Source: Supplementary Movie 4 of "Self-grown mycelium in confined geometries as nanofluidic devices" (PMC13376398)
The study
The authors put mycelium, the thread-like vegetative body of mushroom-forming fungi, into small confined spaces (channels, gaps, meshes), and then test ion transport in the freeze-dried material. Single threads are called hyphae.

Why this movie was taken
It is one of four movies of living mycelium in microchannels, covering different species, channel shapes and growth environments. This one is Pholiota adiposa in a cylindrical channel under mixed conditions: aerial (in air) and submerged (in liquid medium). The paper's channels of this type are about 88 µm wide, moulded in PDMS around a copper wire and bonded to glass; nutrients and mycelium culture are added to a reservoir at one end. The frames do not label which end that is. Light microscope time-lapse, one panel; no stain or fluorescent marker is mentioned. The printed clock runs from 0 to 12.0 hours; the frame interval is not stated. Scale bar 100 µm.

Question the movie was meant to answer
How do the hyphae and the contents of the channel change over time when both aerial and submerged conditions are present?

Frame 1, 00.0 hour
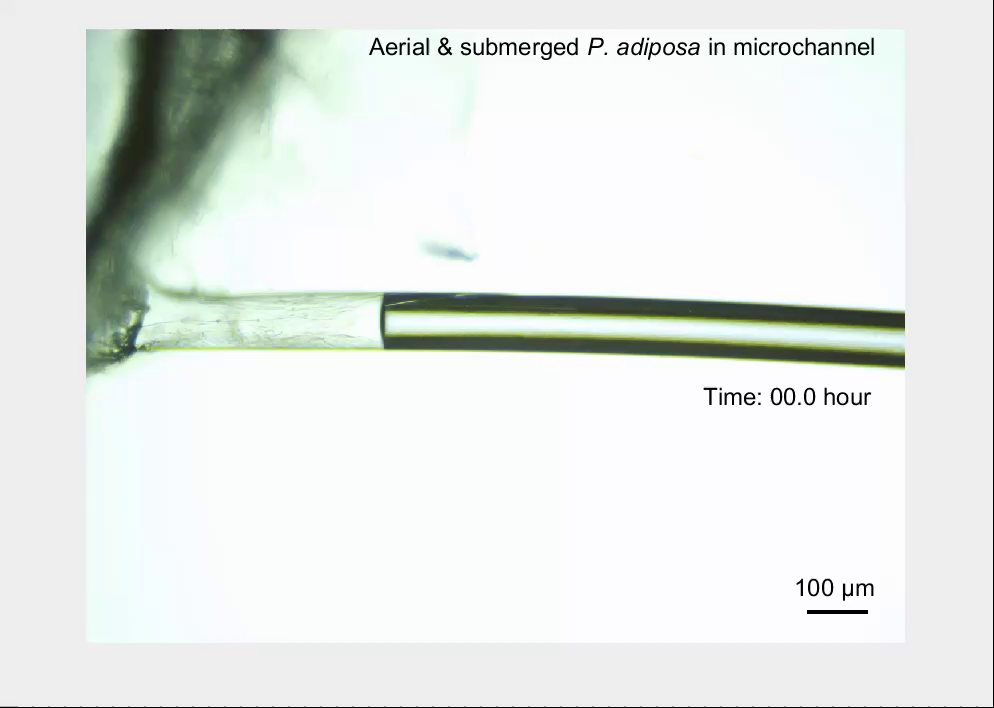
Pholiota adiposa, a wood-decaying basidiomycete, is growing here as a mycelium confined to a cylindrical channel about as wide as a few dozen hyphae. In filamentous fungi generally, each hypha extends only at its tip, where vesicles deliver wall material and turgor drives expansion. Branches fill space behind the tips, and cytoplasm moving through septal pores can supply tips that have left the nutrients. Submerged hyphae absorb medium directly. Aerial hyphae must cross a surface-tension barrier, which many fungi ease with secreted hydrophobins, and then rely on water and nutrients from behind. The movie tests how the mycelium and the liquid around it change when one channel offers both conditions.

At time zero, hyphae already occupy a liquid plug roughly 400 µm long, as a loose, mostly lengthwise mesh that thins toward a curved meniscus. This plug adjoins the dense material at the channel mouth, probably the inoculated reservoir side. Beyond the meniscus the channel holds air, whose refractive mismatch with PDMS darkens its margins. A few fine threads along the wall just past the meniscus are probably hyphae that have already entered the air, though the dark margin could hide others. Whether the meniscus will stay put, and whether tips are advancing, cannot be judged from one frame.

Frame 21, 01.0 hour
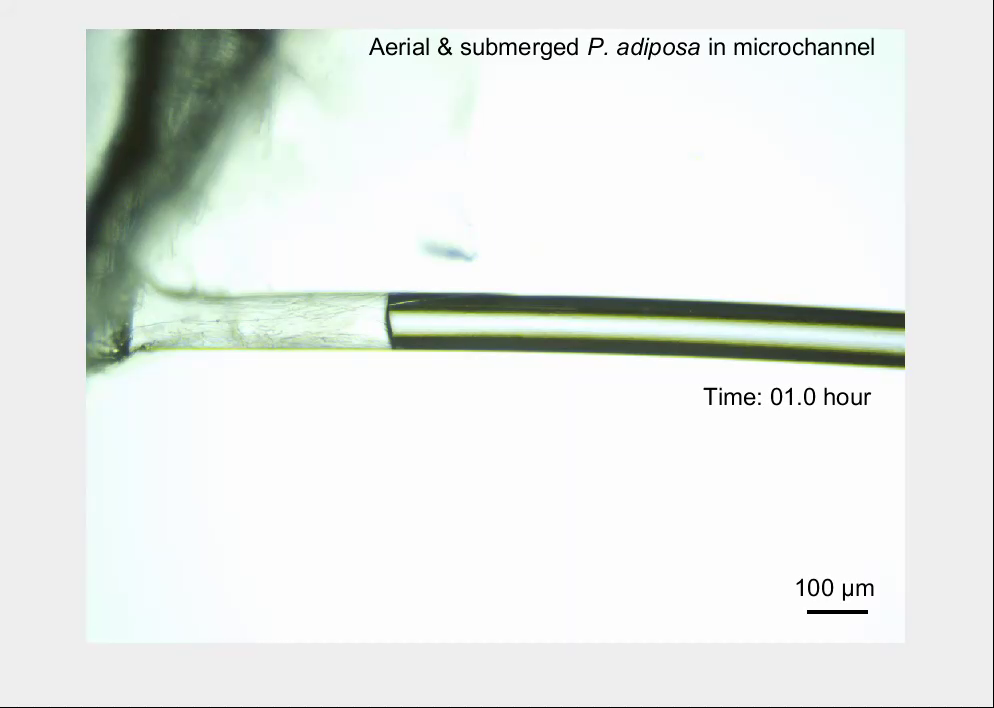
The submerged mycelium is filling out the liquid plug toward the air, and in the second half of the hour the plug itself advances. Hyphae now form a denser, mostly lengthwise mesh that reaches closer to the meniscus, especially along the wall where the fine threads lie, which fits tip extension and branching in medium. Single tips cannot be followed, so some of the added detail may be hyphae moving into focus.

The meniscus holds still for the first half hour, then shifts about 8 to 11 µm into the air and tilts very slightly, trailing at the wall that bears the threads. If hyphae there matter at all, they are more likely to pin the liquid than to wick it forward, but the tilt is only a few micrometres. Pressure or temperature drift, or fluid released by the hyphae, could also move it. The dark edge at the channel mouth had already withdrawn about 20 µm before this, possibly through rewetting or settling there. The thread in the air keeps its tip in the same place, so it is not extending.

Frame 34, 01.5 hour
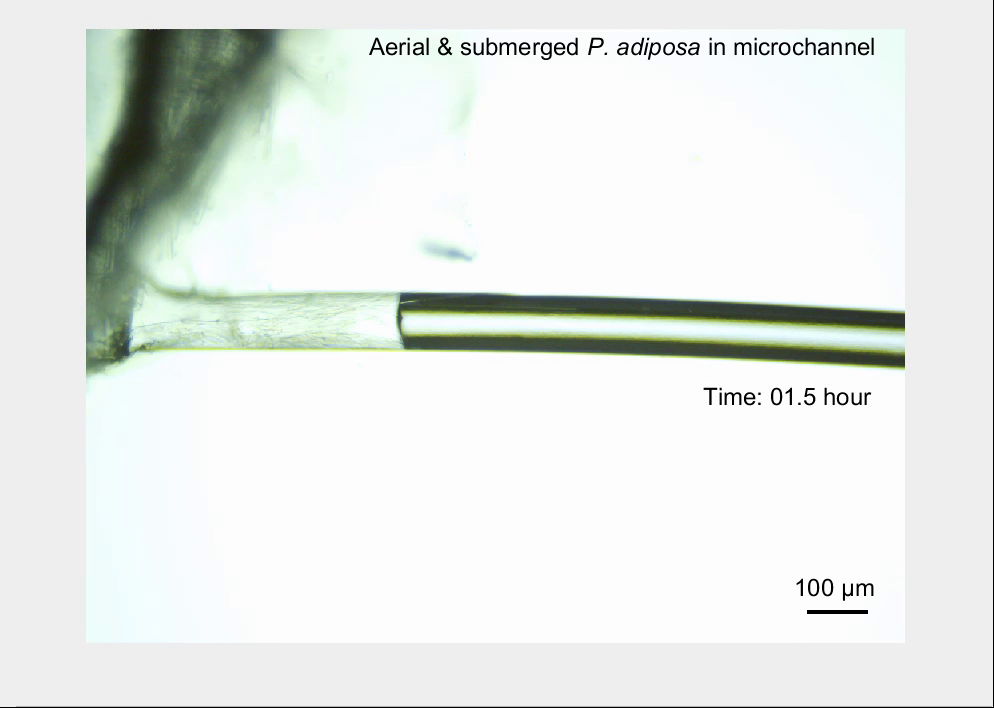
The liquid plug advances again, by about 20 µm along the channel, so the submerged zone is gaining on the aerial one. A second shift in the same direction argues for a sustained cause rather than fluctuating pressure or temperature. The mycelium could be drawing medium forward along wettable hyphal walls or exuding fluid. A non-biological route is equally open: PDMS passes gas, so air leaving through it would let medium creep in.

The meniscus now bears a small dark kink near mid-channel, probably where a hypha or droplet touches and distorts it. The frames do not resolve a tip there. The submerged mesh extends farther along the channel behind the moving front, as expected if hyphae grow into newly wetted space, although flow could also carry or straighten flexible hyphae. The aerial threads at the wall show no clear extension, and the meniscus has moved closer to them, probably wetting their bases.

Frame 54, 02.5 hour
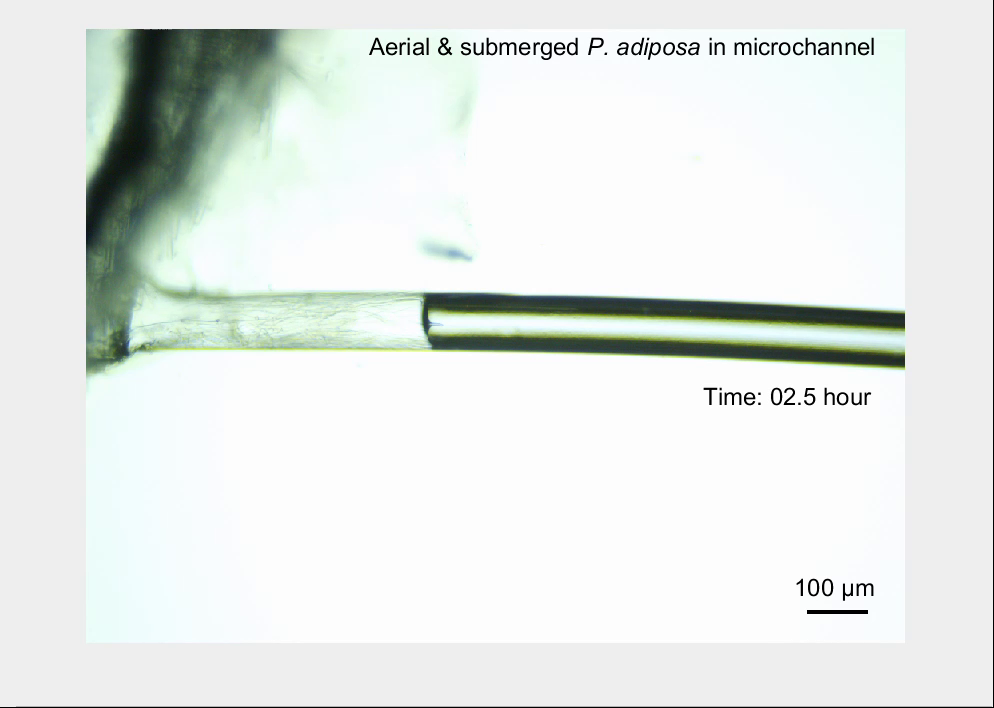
The medium keeps invading the air space, advancing about 40 µm over the hour with about 60% of that in the second half. It now leads much of the mycelium: hyphae along both walls reach close to the meniscus, but mid-channel a nearly clear strip of liquid lies ahead of the mesh. Bulk hyphal growth is therefore unlikely to be pushing the liquid like a piston. Capillary filling, gas loss through PDMS or fluid exuded by hyphae could still do so.

The meniscus leads a little more at the wall opposite the aerial threads, so hyphae on the thread-bearing wall may pin it. Those threads never extended, and the liquid has now passed their tips and engulfed them.

The kink has become a small spike pointing into the air. In the last half hour its tip moves about 33 µm while the meniscus beneath it moves about 25 µm, so the spike lengthens. Carriage by the liquid alone would not lengthen it, which makes a hyphal tip breaching the surface and growing at roughly 65 µm per hour the better reading, although the margin is small.

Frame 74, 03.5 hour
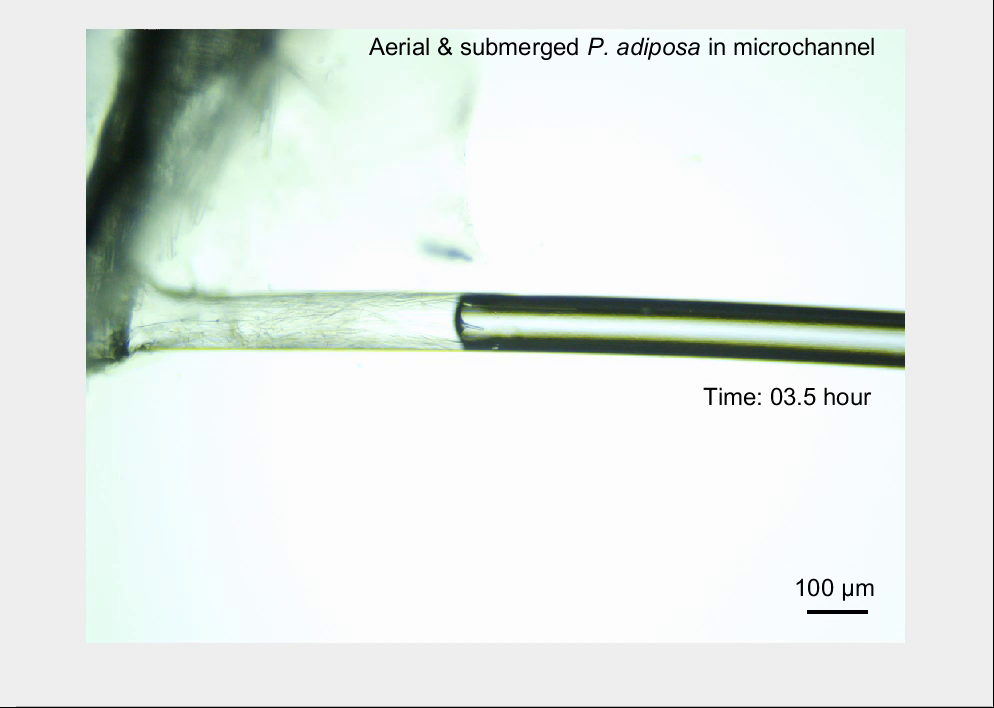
The medium is invading the air space faster, by about 55 µm this hour against roughly 40 µm in the previous one, with slightly more than half again in the second half. The meniscus has nearly lost its tilt and now curves almost evenly, its edges leading along both walls, so the wall site that probably pinned it has let go. Liquid creeping ahead at the edges suggests a wettable wall. Untreated PDMS repels water, so fungal surface-active proteins, medium components or plasma treatment have probably changed it. Capillarity could then pull medium in as air escapes through the PDMS.

Submerged hyphae keep pace only in part: fine, oblique threads reach into newly wetted space along the walls, while mid-channel liquid near the front stays almost clear. The single spike persists and lengthens, now slightly tilted. Its tip advances about 33 µm in each half hour, ahead of the liquid's 25–30 µm, so it is probably a hypha growing at about 65 µm per hour. New thread tips have joined it at both walls, the farthest about 60 µm ahead of the liquid at its wall. A tip so far out cannot be an effect of refraction at the meniscus, and it favours emerging hyphae over passive carriage.

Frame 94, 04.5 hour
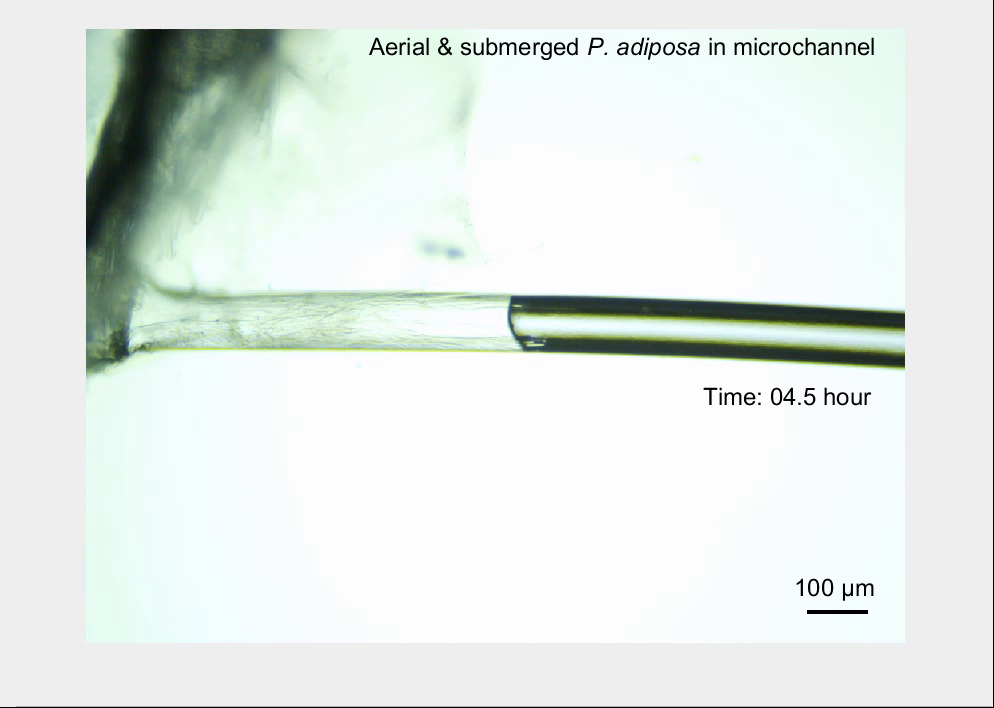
The medium moves faster still, advancing about 85–90 µm this hour against roughly 55 µm before, slightly more than half of it in the first half hour. In an 88 µm channel that is about half a nanolitre. Steady gas loss through PDMS should not by itself speed up, so wetting is probably changing too, perhaps as fungal surface-active proteins or medium components coat the wall. Fluid released by the hyphae remains possible.

The meniscus tilts again, leading by about 15–20 µm at one wall, so the even curve at 3.5 hours did not mark a lasting release from pinning. Fine submerged threads extend along both walls, but mid-channel the liquid near the front remains nearly clear, so the mycelium there is still being outrun.

The mid-channel spike is gone by 4.0 hours, as expected if the faster liquid engulfed it, because the meniscus reached the place where its tip had been. The threads at both walls persist. The tips at the leading wall move about 40 µm in each half hour, against 40–50 µm for the liquid, so they lose some of their exposed length without disappearing. Their pace, near 80 µm per hour, stays similar while the liquid's changes, which fits tip growth.

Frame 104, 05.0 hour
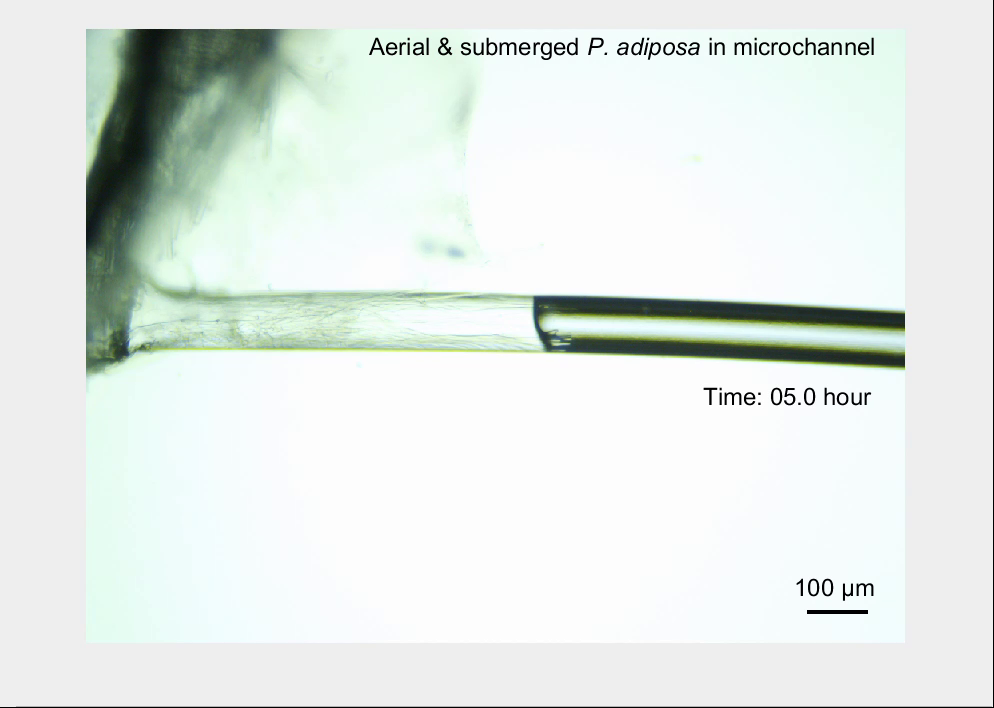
The medium keeps entering the air space, but it has stopped accelerating: it advances about 40 µm in this half hour, close to the pace of the previous one. A steady rate no longer requires wetting to keep improving, so gas loss through PDMS, capillarity and fluid released by hyphae all remain possible.

The denser mesh stays in place behind the moving front, so the liquid is not sweeping the mycelium along as a body. Fine lengthwise hyphae now run nearer the meniscus, including partway across the channel, so sparse leading threads are catching up better than before. Tip growth probably does this, though flow could still straighten or pull loose ends.

The aerial threads beside the leading wall have become more numerous and still reach roughly 40 µm into the air, their tips moving about 40–45 µm, much as in the previous half hours. Their irregular, partly hooked shapes and persistence make growing hyphae likelier than refraction. Because the liquid moves at nearly the same pace, this interval alone cannot separate growth from carriage.

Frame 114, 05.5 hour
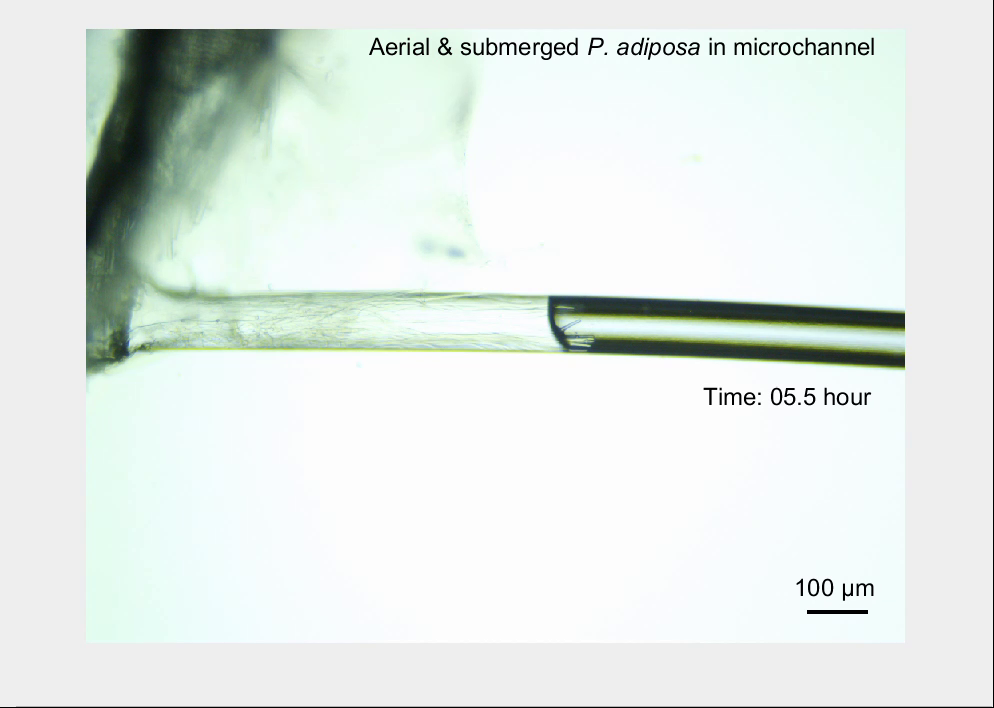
The medium is now slowing, so the aerial hyphae gain on it again. The meniscus advances about 25 µm in this half hour, against roughly 40 µm before, and a little more at the wall where the aerial threads cluster, so its tilt persists. The steady pace I inferred at 5.0 hours therefore did not last. Local pinning, a weaker drive or a longer, more resistant liquid plug could each slow it.

Several straight, diverging threads now stand out in the air, the farthest reaching almost 40 µm beyond where the tips lay before. Slender oblique shapes that outpace the liquid strengthen the case for hyphae over refraction. Tip growth at roughly 75 µm per hour is plausible for a fungus, and passive carriage alone would not take the tips ahead of the meniscus, though threads swinging into new positions could account for part of it.

The submerged mesh shows no clear change, and mid-channel liquid near the front remains sparsely colonised.

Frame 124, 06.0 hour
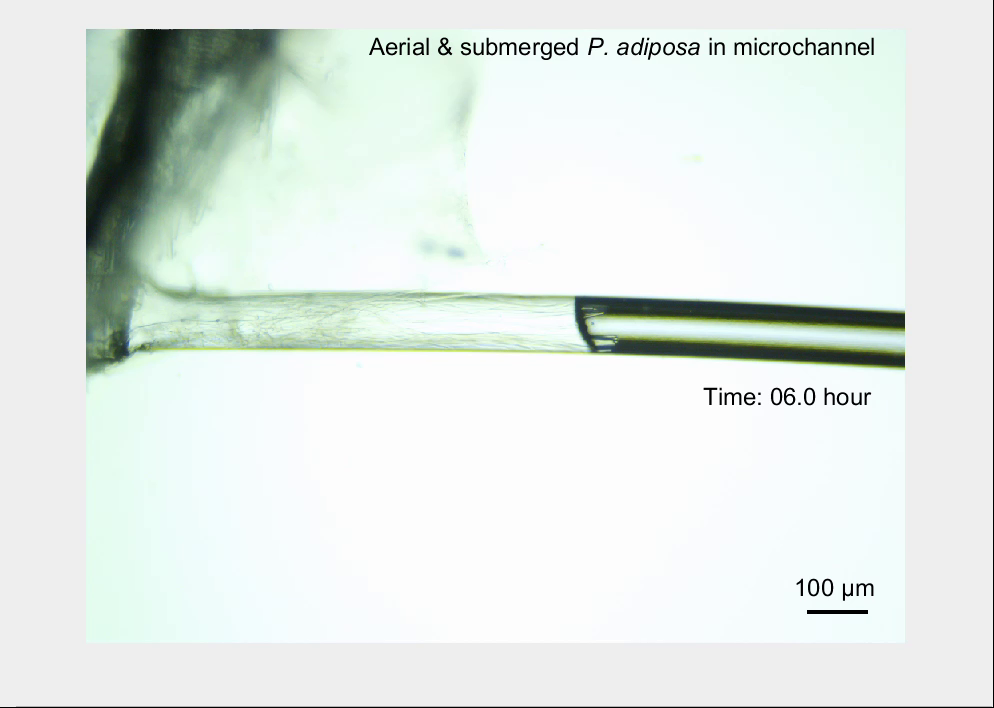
The medium speeds up again and the aerial hyphae now only match it. The meniscus advances about 40–45 µm in this half hour, against about 25 µm before, so the slowdown at 5.5 hours was temporary. That weakens my idea that a longer plug resists flow more, since the plug is now longer still. Intermittent pinning and release fits better, and the meniscus looks more jagged where hyphae cross it, as expected if they hold it locally.

The farthest threads along the leading wall lie roughly 40 µm further on, and fine projections near the opposite wall have moved about as far. Tip growth at about 80 µm per hour could do this, but carriage by the liquid is again possible because nothing clearly outpaces it. The oblique mid-channel thread is no longer distinct, probably engulfed.

Farther back, submerged hyphae stay in place while lengthwise threads reach close to the new front. Some of these may be former aerial hyphae, now wetted and able to absorb medium directly.

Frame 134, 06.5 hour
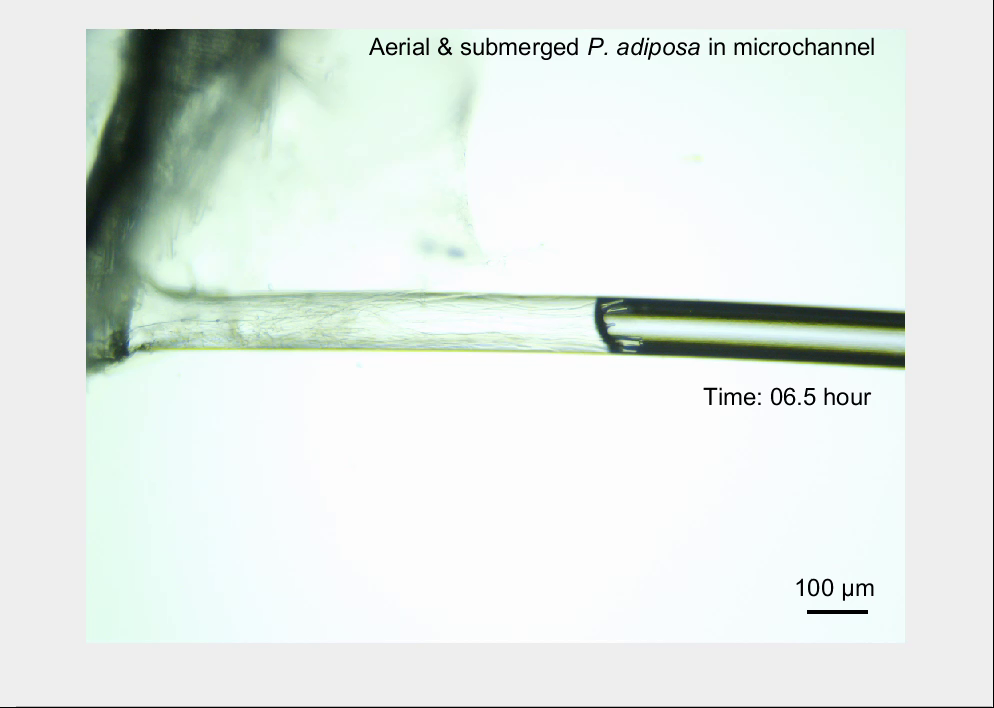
The medium slows again while the aerial hyphae keep pace or gain slightly, so neither zone is clearly winning. The meniscus advances about 30–35 µm in this half hour, against 40–45 µm before, and this time slightly more at the trailing wall, easing the tilt a little. A lead that passes from one wall to the other fits intermittent pinning, probably by hyphae crossing the surface, better than a steady change in wetting.

Thin oblique threads beside the trailing wall now stand out more clearly in the air, and their tips lie about 30 µm further along. Those clustered at the leading wall have gone roughly 35–40 µm, slightly farther than the liquid there. Tip growth at 60–80 µm per hour would explain this, but the margin is too small to exclude carriage by the meniscus.

Behind the front, the denser mesh stays in place and fine lengthwise hyphae reach the newly wetted space, some probably aerial threads that the liquid has overtaken.

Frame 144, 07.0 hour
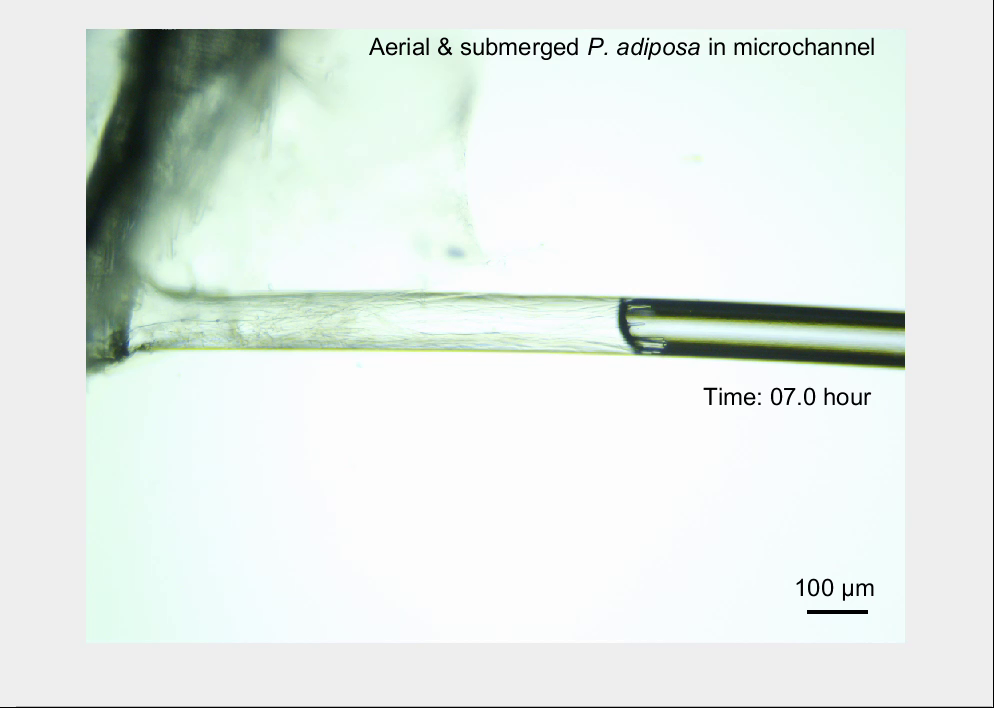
The medium speeds up again and the aerial hyphae advance with it, so the two zones stay in step. The meniscus moves about 35–40 µm in this half hour, against 30–35 µm before, and nearly equally along both walls, so the tilt persists. The alternation between slower and faster half hours still fits intermittent pinning, but the differences are small and a fluctuating drive could produce them too.

Thread tips beside both walls lie about 40 µm further on, which tip growth or carriage by the liquid could equally explain. Better evidence for growth comes from mid-channel, where a short stub has become a slender projection reaching perhaps 10 µm farther beyond the meniscus. The thread beside the trailing wall now runs more nearly along the channel, probably because the moving surface turned it or a different hypha took its place.

In the newly wetted stretch, fine submerged hyphae reach the front, some curving toward the leading wall. They probably include former aerial threads, which can now draw directly on medium.

